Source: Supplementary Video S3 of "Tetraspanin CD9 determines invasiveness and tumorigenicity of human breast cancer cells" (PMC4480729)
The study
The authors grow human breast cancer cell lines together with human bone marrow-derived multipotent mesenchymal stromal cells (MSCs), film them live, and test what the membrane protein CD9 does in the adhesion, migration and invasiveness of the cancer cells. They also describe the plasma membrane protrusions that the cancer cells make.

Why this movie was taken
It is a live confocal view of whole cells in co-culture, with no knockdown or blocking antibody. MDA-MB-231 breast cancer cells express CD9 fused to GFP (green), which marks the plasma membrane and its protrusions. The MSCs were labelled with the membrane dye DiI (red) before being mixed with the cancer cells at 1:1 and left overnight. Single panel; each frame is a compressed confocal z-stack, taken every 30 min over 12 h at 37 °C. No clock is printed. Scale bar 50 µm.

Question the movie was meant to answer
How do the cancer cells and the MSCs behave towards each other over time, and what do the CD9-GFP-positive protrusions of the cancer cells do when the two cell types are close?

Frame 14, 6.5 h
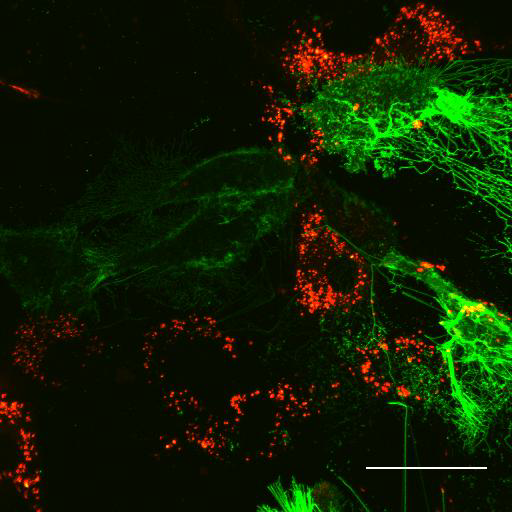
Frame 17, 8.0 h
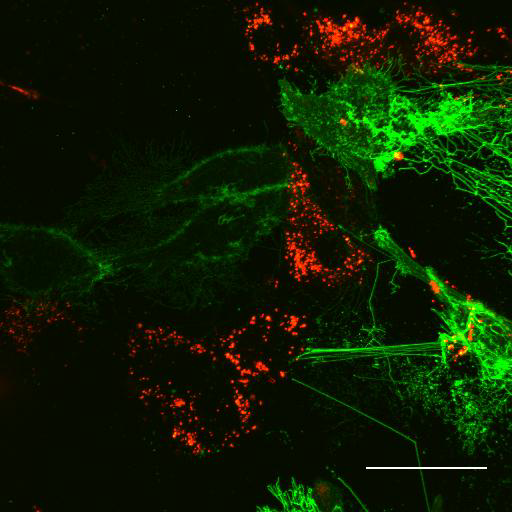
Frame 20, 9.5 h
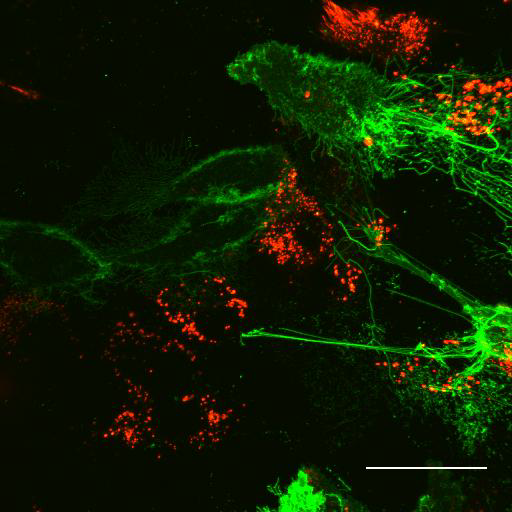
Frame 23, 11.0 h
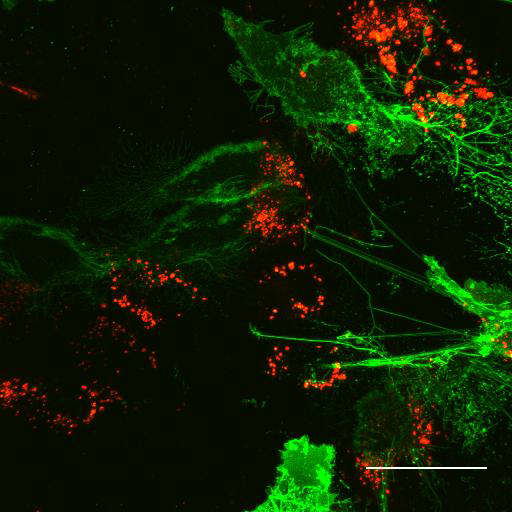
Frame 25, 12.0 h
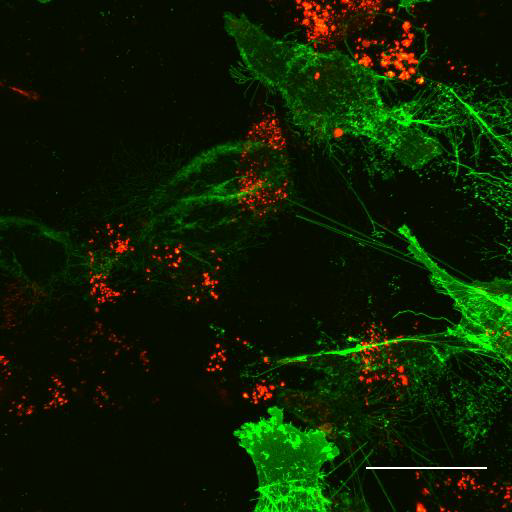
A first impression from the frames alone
A thin CD9-positive bridge appears to remain between two cancer cells after they touch and part. Seen: at 9.0 h fine strands run from the upper cell's margin to the lower cell's process tip. The process withdraws roughly 30 µm between 10.0 and 10.5 h. From 10.5 to 12.0 h a thin straight line runs from near the upper cell, through a small branched node that hardly moves, to the lower process. Inference: this may be a cancer-to-cancer tether drawn out as the cells separate, held part-way by a substrate adhesion. Established: nanotube-like bridges can form when touching cells part. The alternative is two retraction fibres that meet at one footprint. It matters because the notes treat mainly cancer-MSC links.

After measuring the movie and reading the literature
A retracting cancer cell leaves an anchored membrane tether
In one event, an arm of a breast cancer cell pulled back and left a thin taut membrane strand hooked on a fixed footprint, and this strand was not the one that had joined the two bright cells an hour earlier; what holds its far end cannot be told from the movie.

What could not be tested comes first. The movie is a projection with one frame per half hour, so it cannot show height, membrane continuity or whose membrane each half of the strand is. All that follows is one event.

The reader saw a thin CD9-positive bridge that seems to remain between two cancer cells after they touch and part. The line is real. Its proposed origin is not supported.

At 9.0 h fine strands do join the upper cell (C in the paper's Fig. 8B) to the tip of the lower cell's process (F). In all three frames from 11 to 12 h a thin straight line runs from C's ragged margin, past a small node, to F's process. F's process withdrew about 31 um between 10.0 and 10.5 h, and the node stayed within 0.4 um without image drift.

Two facts separate the early strands from the late line. The 9.0 h strands are faint at 9.5 h and undetected in the gap at 10.0 h. At 10.5 h the new strand ends in a bright tip about 13 um short of C. Only by 11 h does the line reach C's margin.

The best reading is a retraction fibre of F. It is one of four strands in F's fan after the withdrawal, and the node is a footprint where F's tip had been. The line does not end at the node: a short stalk joins them, and the line bends to about 155 degrees there as F advances again. That suggests one strand pinned from the side, but contrast dips over old footprints above it and brightness above and below does not decide, so two fibres meeting remains possible.

What holds the far end is open. A faint third cell filled the gap until 10.5 h. The strand's tip lay at its edge then, and a dim-red remnant lay beside the line's end at 11 and 11.5 h. By 12 h the remnant had moved away and the end had not followed it. So the third cell may have held the end at first, but not at 12 h; C or an old footprint may hold it then.

The paper reports CD9-positive links between cells, trailing filopodia and footprints, but I found no account of this event in the figures and text examined. The nearest work shows nanotubes and foot-like contacts in the same cell line; branched, anchored retraction fibres and part-way anchored nanotubes are also known. The other three movies cannot test it. It is an ordinary kind of tether with a neat geometry.

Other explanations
1. The 9.0 h C-F strands survive as the later line (about 5%). For: C and F are bridged at 9.0 h and the late line ends at C's margin. Against: strands not detected in the gap at 10.0 h; the 10.5 h strand stops about 13 um short of C.
2. A new C-F link made between 10.5 and 11 h, on F's strand or one grown from C (about 20%; overlaps the best explanation if the strand is F's). For: the line reaches C's tuft in 3 of 3 frames; at 12 h no third cell lies there; the upper line shifts left about 5 px from 11.5 to 12 h. Against: C's inner DiI spot moved about 12 px in that interval, so the line does not simply follow C; a projection cannot show contact; my C-margin measurement failed.
3. Two separate fibres meeting at one footprint (about 5-10%). For: old footprints lie along the upper part and contrast dips there. Against: the line passes the node on a stalk and is nearly straight at 11 h. Brightness does not decide: medians upper/lower 106/104, 83/99, 83/98, 108/85 with wide 10-90% ranges.
4. Strand glued down along its whole length (<1%). Against: lateral shifts.
5. Artefact (<1%). Against: drift <=0.3 px and mostly flat null paths.

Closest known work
Nearest: PMC5591308 (opened, Results read): MDA-MB-231 with membrane GFP make nanotubes between cells (14.9 +/- 6.3 um) and similar strands with foot-like contacts on the glass. Same cell line and both kinds of contact. Differs: separate populations and no parting event in the part read; spans here about 45-56 um.
PMC4480729 (source, opened): same cells; CD9+ trailing filaments, footprints and thin links between cells; does not follow this tether.
PMC11900186 (opened, passages read): retraction fibres anchored at tips and along their length, branched at three-way junctions. Same geometry. Differs: no cell partner in the passages read; L929 cells.
PMC5455910 (opened, passages read): BMSC nanotubes anchored part-way on substrate micropillars, turning there. Differs: pillars rather than a footprint.
PMC11383530 (opened, passages read): CD9 stabilises TNTs in SH-SY5Y cells (control mean lifetime 10.5 min, 22.6 min with CD9 antibody) and states the dislodgement model. Here the line is seen in 3 frames spanning 1 h.
PMC13237313 (not opened, abstract only): cell dislodgement as a TNT formation mode.
LEFT AS NEW: only one filmed example combining a fixed footprint, a side stalk and a strand that later reaches another cell's margin.

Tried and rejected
Dim-cell segmentation is contaminated by halos, so its centroid was not used. Brightness comparison in a check looked equal at frames 23-24 but missed the ridge at 22 and 25; redone with ridge tracking, it is similar within wide spread and is no longer used as evidence for one strand. Tracking of C's margin failed in several columns. Red beside the end supported third-cell attachment at frames 23-24 but spoke against it at 25, so that claim was narrowed. A first idea that F's strands to MSC G move with G is kept only as an impression: their ends were not tracked. Null paths crossing other fibres (up to 31) were not counted as noise.

